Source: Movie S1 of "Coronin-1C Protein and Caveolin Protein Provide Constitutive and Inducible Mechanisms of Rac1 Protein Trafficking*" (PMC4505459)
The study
The authors use cultured mouse embryonic fibroblasts and siRNA knockdown to ask what the actin-binding protein coronin-1C (Coro1C) and the endocytic protein caveolin do in moving the GTPase Rac1 within the cell.

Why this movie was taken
To follow Rac1 at one place on the membrane in living cells. Cells spread on fibronectin express Rac1 tagged with photoactivatable GFP, which fluoresces after 405 nm light. A box of about 1.5 x 1.5 µm was photoactivated at the lateral membrane (the non-protrusive sides and rear of the cell). GFP is shown in false colour for intensity. Four panels, left to right: control (Ctrl), Coro1C knockdown, caveolin knockdown (CavKD), and double knockdown (Cav/Coro1C KD). Spinning disk confocal, 63x objective, 2 images per second. The printed clock runs from -5.0 to 30.0 s, with photoactivation at about 0 s. No scale bar is visible in the first and last frames.

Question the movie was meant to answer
What happens over time to the GFP-Rac1 signal activated at the lateral membrane, and does it differ between the four conditions?

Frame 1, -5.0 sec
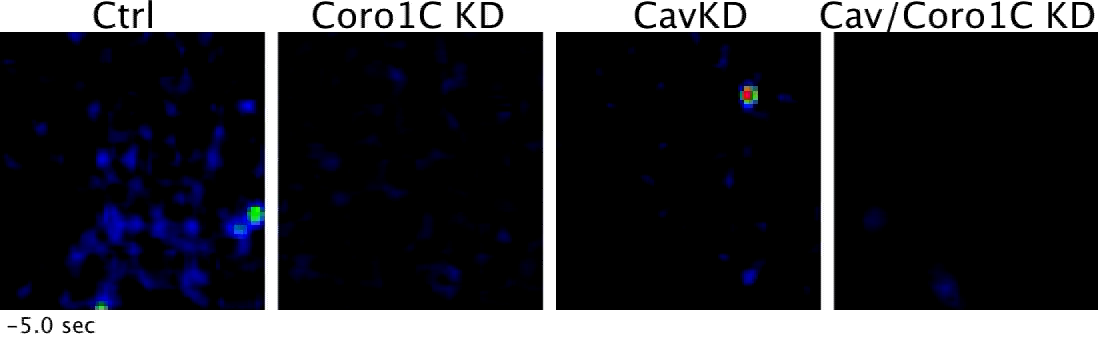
Rac1 is the small GTPase that drives Arp2/3-dependent actin protrusion, and a fibroblast moving over fibronectin must keep it active at the front and restrained along its sides and rear. A prenylated, basic tail holds Rac1 on the inner face of the plasma membrane, GEFs and GAPs switch it on and off, and RhoGDI can carry it through the cytosol. From any one patch, Rac1 can therefore diffuse sideways in the membrane, dissociate into the cytosol, or leave on endocytic vesicles. Earlier work implicates Coro1C in releasing Rac1 from the lateral membrane, and caveolin in its internalisation. Removing each protein, then both, asks whether these are separate exit routes that can compensate for each other.

The cells are now at baseline: Rac1 is presumably present at the membrane, but its photoactivatable GFP has not been switched on, so the pool is essentially invisible. Control shows scattered weak signal with a few brighter specks, the caveolin knockdown has one intense punctum, and the other two are nearly dark. These are probably autofluorescence, noise or a little already-activated probe, so they say nothing about Rac1 abundance in each condition. The 405 nm pulse will mark one local cohort, whose loss or retention can then be followed.

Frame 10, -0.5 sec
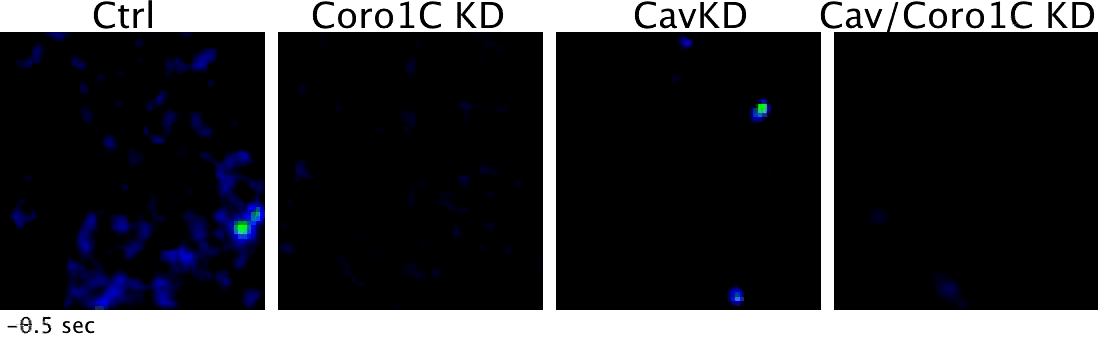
The Rac1 cohort is still unmarked: none of the four cells shows a sustained rise in GFP over these 4.5 s, so the imaging light alone is not noticeably activating the probe. Any jump after the 405 nm pulse can therefore be credited to locally activated Rac1.

The few bright structures behave differently from the background. In the control, two neighbouring puncta hold their place throughout, so they are real, nearly immobile objects rather than noise, perhaps autofluorescent or carrying a little already-fluorescent Rac1. The weak signal around them rearranges from image to image, as expected near the detection limit. In the caveolin-knockdown cell, the punctum fades within about 3 s, then brightens again slightly displaced, which would fit a small vesicle drifting through the thin confocal plane, though its identity is unknown. The double knockdown keeps two very faint, fixed spots. None of this yet reveals a difference in Rac1 trafficking.

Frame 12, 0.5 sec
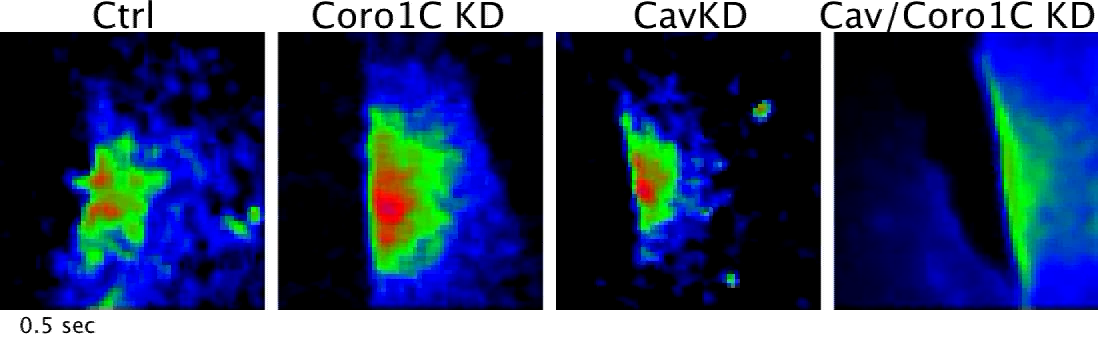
The 405 nm pulse has now marked a cohort of Rac1 at the lateral edge of all four cells, and the jump from near darkness within one second confirms that this signal is newly activated. In the control, Coro1C-knockdown and caveolin-knockdown cells, Rac1 is concentrated in a patch against the cell edge and falls off inward. That fits a membrane-bound pool, which diffuses slowly, beside Rac1 that was cytosolic or has already spread; RhoGDI-bound Rac1 could cross micrometres in half a second.

The double-knockdown cell shows a long, thin rim of Rac1 along its edge and a broad interior haze. Weak signal also appears beyond a dark gap, probably in a neighbouring cell or process; diffusion could not carry Rac1 there, so stray activating light may contribute to the haze. Starting size and brightness probably reflect expression, geometry and display scaling, so loss from each edge must be judged against its own start. The older puncta lie outside the patches.

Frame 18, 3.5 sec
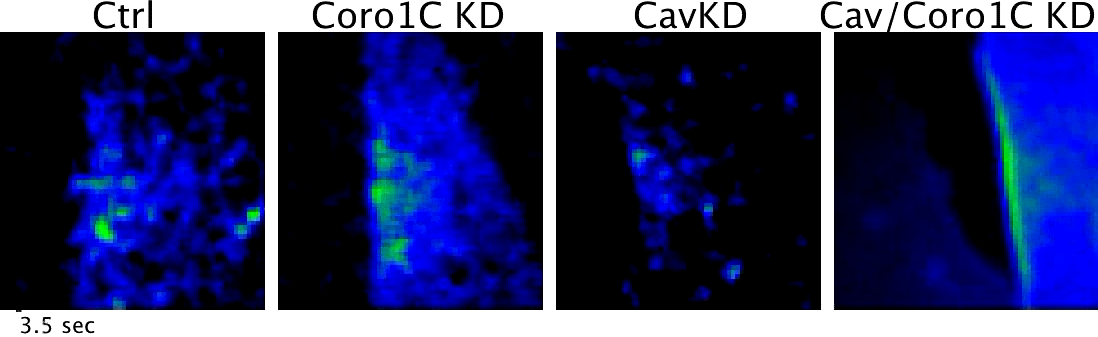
Rac1 is leaving the marked lateral membrane within seconds in three of the cells. By 3.5 s the centre of the patch keeps about half its 0.5 s signal in both control and Coro1C knockdown, and about 30% in the caveolin knockdown. The Coro1C-knockdown band looks stronger mainly because it began brighter. Its Rac1 visibly spreads: further along the cell edge, outside the patch, signal about doubles between 0.5 and 1.5 s while the patch falls.

The double-knockdown cell differs in speed: its marked edge still holds about three quarters of its starting signal. Its rim and interior dim by similar fractions, about 15%, so Rac1 is lost slowly across the cell rather than held at the rim while the haze clears.

In earlier work with this assay, signal persisted in fixed cells and a longer activated strip decayed at a similar rate, so loss was mainly inward movement rather than bleaching or sideways membrane diffusion [PMC4179493]. Release into cytosol probably dominates here too. No vesicle is seen leaving, although two nearly fixed puncta, dark before the pulse, flicker around the caveolin-knockdown patch. The persistent control puncta argue against focus drift there.

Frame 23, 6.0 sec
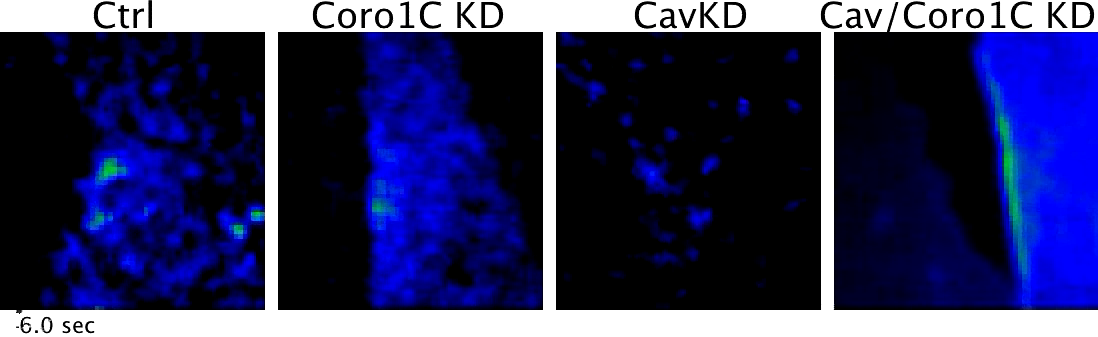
Rac1 keeps leaving the lateral membrane in the Coro1C-knockdown cell: the band at its edge shrinks stepwise to a weak remnant, while haze fills the cell. A round compartment, probably a vacuole or large endosome, stays dark inside the haze, so Rac1 has probably spread through the cytosol and membranes around it. About 38% of the starting signal remains at the patch centre by 6 s, against about 31% in the control. Any delay without Coro1C is therefore slight in this cell, although caveolin-dependent and passive exit may be compensating.

The caveolin-knockdown cell keeps only about a tenth of its marked pool, so caveolin is not essential for Rac1 to leave here. A few nearly fixed specks flicker inward of the old patch. Control Rac1 has slowed after its steep early fall, and the bright spots near its edge rearrange every half second and cannot be followed as vesicles.

In the double knockdown, Rac1 still outlines the edge and keeps about two thirds of its starting signal. Rim and interior again fade together, by about a tenth each. The whole marked pool disperses slowly, which fits fewer exits but also fits a cell in which much of the Rac1 was marked at once.

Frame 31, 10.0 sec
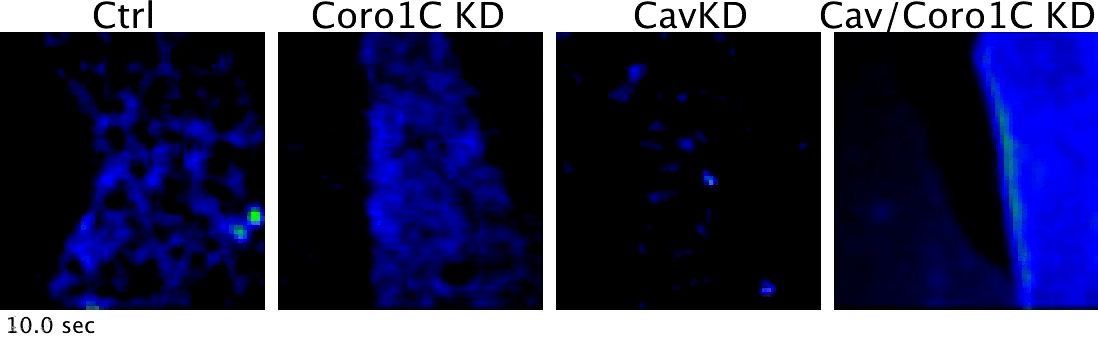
Rac1 has lost most of its local enrichment at the lateral membrane in the control and both single knockdowns. Control Rac1 keeps two edge spots until about 6.5 s, then only low, rearranging signal, and is down to roughly a tenth of its start. In the Coro1C-knockdown cell the bright remnant flickers out by 8.5 s, but a faint band persists: averaged over 9 to 10.5 s, the edge still exceeds the adjoining interior by about half. Nearly a quarter of the starting signal remains there, a modest delay in the direction reported earlier for many cells, where half-times were 3.96 s without Coro1C and 2.30 s in controls [PMC4179493].

The caveolin-knockdown cell shows only sparse specks. Two drift little from about 7 s and probably correspond to the puncta present before the pulse. Another, closer to the old patch, flickers where nothing was visible before activation, so it may hold marked Rac1, but it does not travel.

In the double knockdown, Rac1 still outlines the edge and keeps over half its starting signal, now fading slightly faster at the rim than inside. Residual escape into the interior would do this. The contrast with both single knockdowns supports alternative exits, although membrane seen edge-on would also look bright if Rac1 were already evenly spread over it.

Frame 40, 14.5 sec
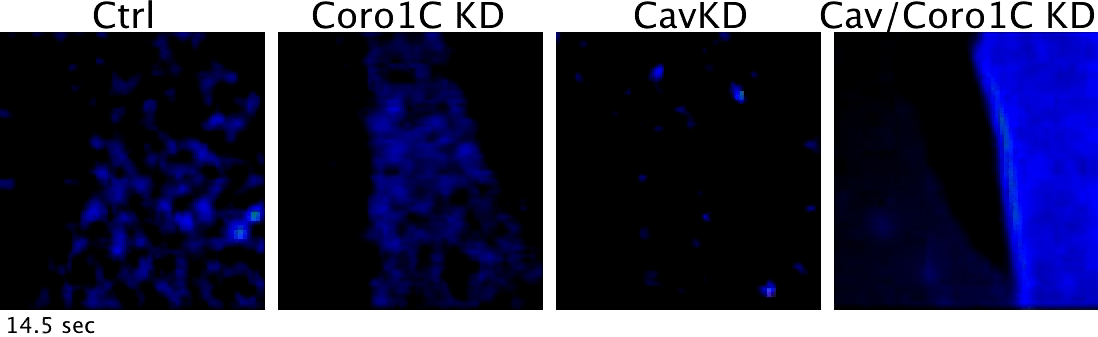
Rac1 has passed from rapid local escape to slow dilution: no lateral patch re-forms in the control or either single knockdown, so nothing here suggests that the cohort is returning to its starting site. In the Coro1C-knockdown cell the haze dims and keeps its outline, as expected if already mixed Rac1 spreads into the rest of the cell, with some bleaching. A faint excess remains along its edge when images from several seconds are averaged. Control Rac1 also thins into sparse, rearranging signal near the level seen before the pulse.

In the caveolin-knockdown cell, a speck inward of the old patch weakens by 11.0 s. The punctum that is clear at 11.5 s is not a new arrival: it sits where one had already been flickering since about 6 s, close to the punctum seen before activation. No transport needs to connect the two. A second old punctum drifts slowly away from the patch.

Double-knockdown Rac1 still lines the edge, but the rim loses slightly more than the interior, about 13% against 10% over this interval. Retention is therefore incomplete. Roughly half of the starting edge signal remains at 14.5 s, whereas the control reached half by about 3 s.

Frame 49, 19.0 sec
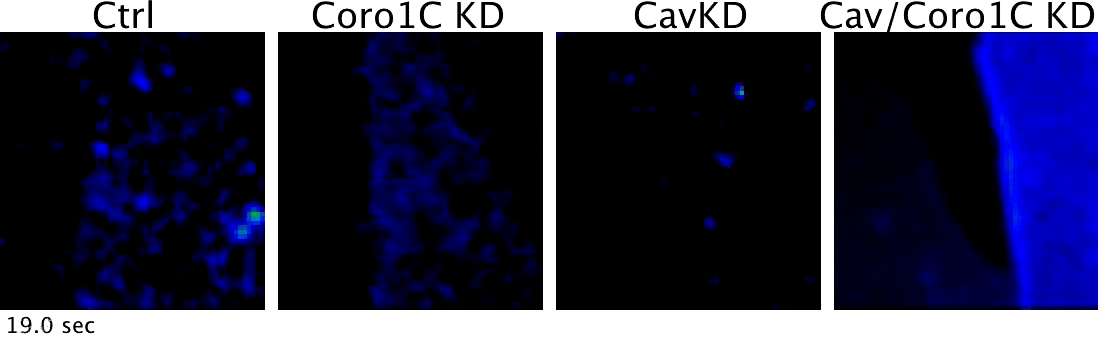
Rac1 is now being lost at the same pace from the rim and the interior of the double-knockdown cell: each dims by about a tenth between 14.5 and 19 s. The bright line along the membrane seems to thin because its brightness is crossing a step in the false-colour scale, while the rim stays about 1.4 times as bright as the interior. Preferential exit from the edge is therefore no longer visible. Bleaching, or dilution of an already mixed pool into the rest of the cell, would dim both together. Loss of both proteins still leaves far more marked Rac1 at this edge than in the other cells, relative to its start.

In the Coro1C-knockdown cell the mixed haze keeps thinning and breaking up, mostly away from the edge. Averaged over these seconds, the edge remains about 1.4 times the interior, which could be cell thickness, edge-on membrane or a trace of retained Rac1. Control Rac1 stays near the detection limit, with the two old puncta flickering in place. In the caveolin-knockdown cell, one old punctum persists and another drifts away from the patch and fades around 18 s, probably by leaving the focal plane. Neither can be traced to the marked patch.

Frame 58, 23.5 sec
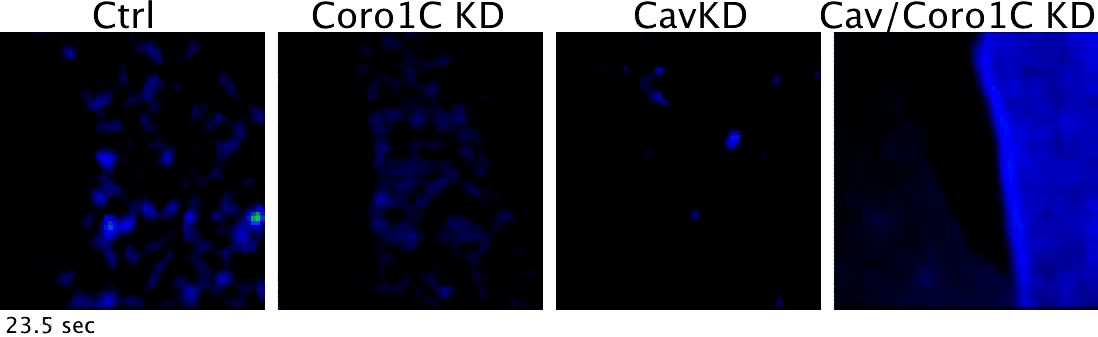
Rac1 now changes slowly in all four cells, and the clearest remaining local pool is at the edge of the double knockdown. Its rim is still about 1.4 times as bright as the interior, and both fade by only 6 to 7% over these 4.5 s. A constant ratio suggests that rim and interior have come into balance, with slow bleaching or dilution of the whole pool. Rac1 exchanging on and off the membrane, or simply membrane seen edge-on, could keep the rim visible.

Without Coro1C alone, the mixed haze thins further. No bright band returns, but averaging several images still shows a weak excess along the edge. Control Rac1 is close to its level before the pulse; brief clusters along its edge do not last, so they are not evidence of return. Its two old puncta trade brightness in place, as blinking or small axial movements would cause.

In the caveolin-knockdown cell, a punctum first seen at about 19 s, well inward of the old patch, moves steadily deeper along the cell for the next few seconds while others blink in and out. It behaves like a slowly transported vesicle, but it appeared long after the patch had gone, so nothing shows that it carries the marked Rac1.

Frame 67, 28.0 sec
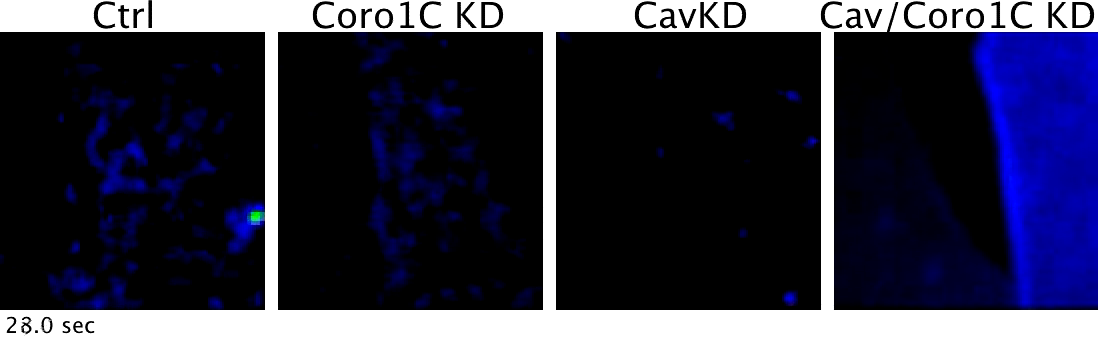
Rac1 has reached a near-steady distribution while its amount still falls slowly: no cell regains a lateral patch, and only the double knockdown keeps an edge visible in single images. From 23.5 to 28 s its rim fades by about 6% and its interior by about 10%, so the ratio between them is held or even rises slightly. The interior remains far above its dark state before the pulse.

This tempers my reading of retention. If stray light marked Rac1 through much of this cell, little unmarked Rac1 is left to dilute it, and edge-on membrane could hold a faint rim at equilibrium. The slow earlier decline still fits delayed exit when both Coro1C and caveolin are missing, but one cell per condition cannot settle it.

Without Coro1C alone, a weak Rac1 haze persists. Images averaged over these seconds still show more signal along its edge than inside, so edge enrichment as such is not unique to the double knockdown. In the control, the two old puncta keep trading brightness in place. The moving caveolin-knockdown punctum weakens after 26.5 s, probably as it leaves focus. Neither behaviour reports exit of the marked cohort.

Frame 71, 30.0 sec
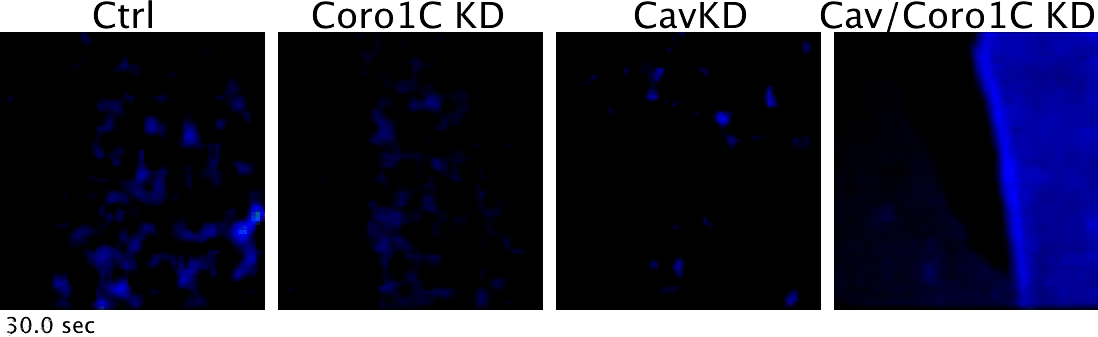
The Rac1 cohort keeps its near-steady distribution to the end. Rac1 still outlines the edge of the double-knockdown cell, with rim and interior each a few per cent dimmer over these 2 s, while the control and both single knockdowns regain no lateral patch. Without Coro1C, a weak, patchy Rac1 haze persists. The control's brighter old punctum dims, recovers and dims again in place, so this is flicker rather than transport. In the caveolin-knockdown cell, two specks stay close to where they were while others appear for single images; none can be linked to the marked cohort.

Overall, Rac1 lost half its patch signal in about 2 s without caveolin, 2.5 s in the control, 3 s without Coro1C and 15 s without both. The single Coro1C knockdown was therefore only modestly slow here; earlier measurements of 18 cells gave a clearer delay [PMC4179493]. The large effect of removing both fits Coro1C-dependent release and caveolin-dependent uptake as partly redundant exits, but the movie shows neither mechanism directly. The double-knockdown rim and interior faded largely together, and its broader activation and edge-on membrane leave the conclusion dependent on quantifying many cells.

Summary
Rac1 sits on the inner face of the plasma membrane through a lipid-modified tail and can leave a patch by lateral diffusion, by release into cytosol or by endocytosis. Fibroblasts need these exits to keep Rac1 restrained along their sides. Before the pulse (-5 to -0.5 s) the probe was essentially dark. At 0.5 s the pulse had marked Rac1 at the lateral edge of all four cells. By 3.5 s about half the patch signal remained in control and Coro1C knockdown, 30% without caveolin and three quarters in the double knockdown. Without Coro1C, Rac1 visibly spread along the cell between 0.5 and 1.5 s, then thinned as a haze with a faint edge excess to 30 s. In the double knockdown, rim and interior faded slowly and largely together; the rim stayed visible throughout. Alternative exits through Coro1C and caveolin would explain the slow loss, but no vesicle carrying marked Rac1 or release event was identified.

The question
The movie answers it partly. Activated Rac1 leaves the lateral membrane in every condition, but at different speeds. At 10 s about 11% of the patch signal remains in control, 2% without caveolin, 23% without Coro1C and 58% without both; at 30 s only the double knockdown keeps a large share, about 40%. These fractions come from false-coloured panels with separate and partly clipped scaling, so small differences, including the caveolin knockdown's faster loss, are unreliable. The modest Coro1C delay agrees with earlier half-times of 3.96 s against 2.30 s in controls [PMC4179493]. That work also found that signal persisted in fixed cells and that a longer activated strip decayed at a similar rate, so bleaching or rim length alone is unlikely to explain the main difference. The double-knockdown cell, however, began with haze across much of the field, so little dilution or edge-on membrane could imitate retention. One cell per condition cannot separate these; normalised decay curves from many cells could.

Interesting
First, the double-knockdown rim starts about 1.5 times as bright as the interior, approaches 1.4 by about 12.5 s, then keeps nearly that ratio while both fade. A mobile edge pool may leave early, after which membrane and interior stay in balance. Confidence is moderate for the pattern, because the colour scale is uneven near these levels, and low for the cause. Activating equal-sized boxes beside a membrane marker, with and without RhoGDI, would test this.

Second, without Coro1C, Rac1 outside the patch about doubles within a second and then fills a bounded strip of cell around a round dark compartment. This is the clearest sign in the movie of Rac1 moving rather than bleaching. Whether it travels in cytosol or membrane is uncertain. Soluble photoactivatable GFP in cells of matched shape would show how much is free diffusion.

Third, the caveolin-knockdown cell contains several puncta. Two preceded activation and drift; two nearly fixed ones are first seen around the patch just after the pulse; one moves inward from about 19 s. Vesicles from a caveolin-independent route could explain them, but confidence is low. Two-colour imaging with endosome markers, plus unactivated and untransfected controls, would identify them.

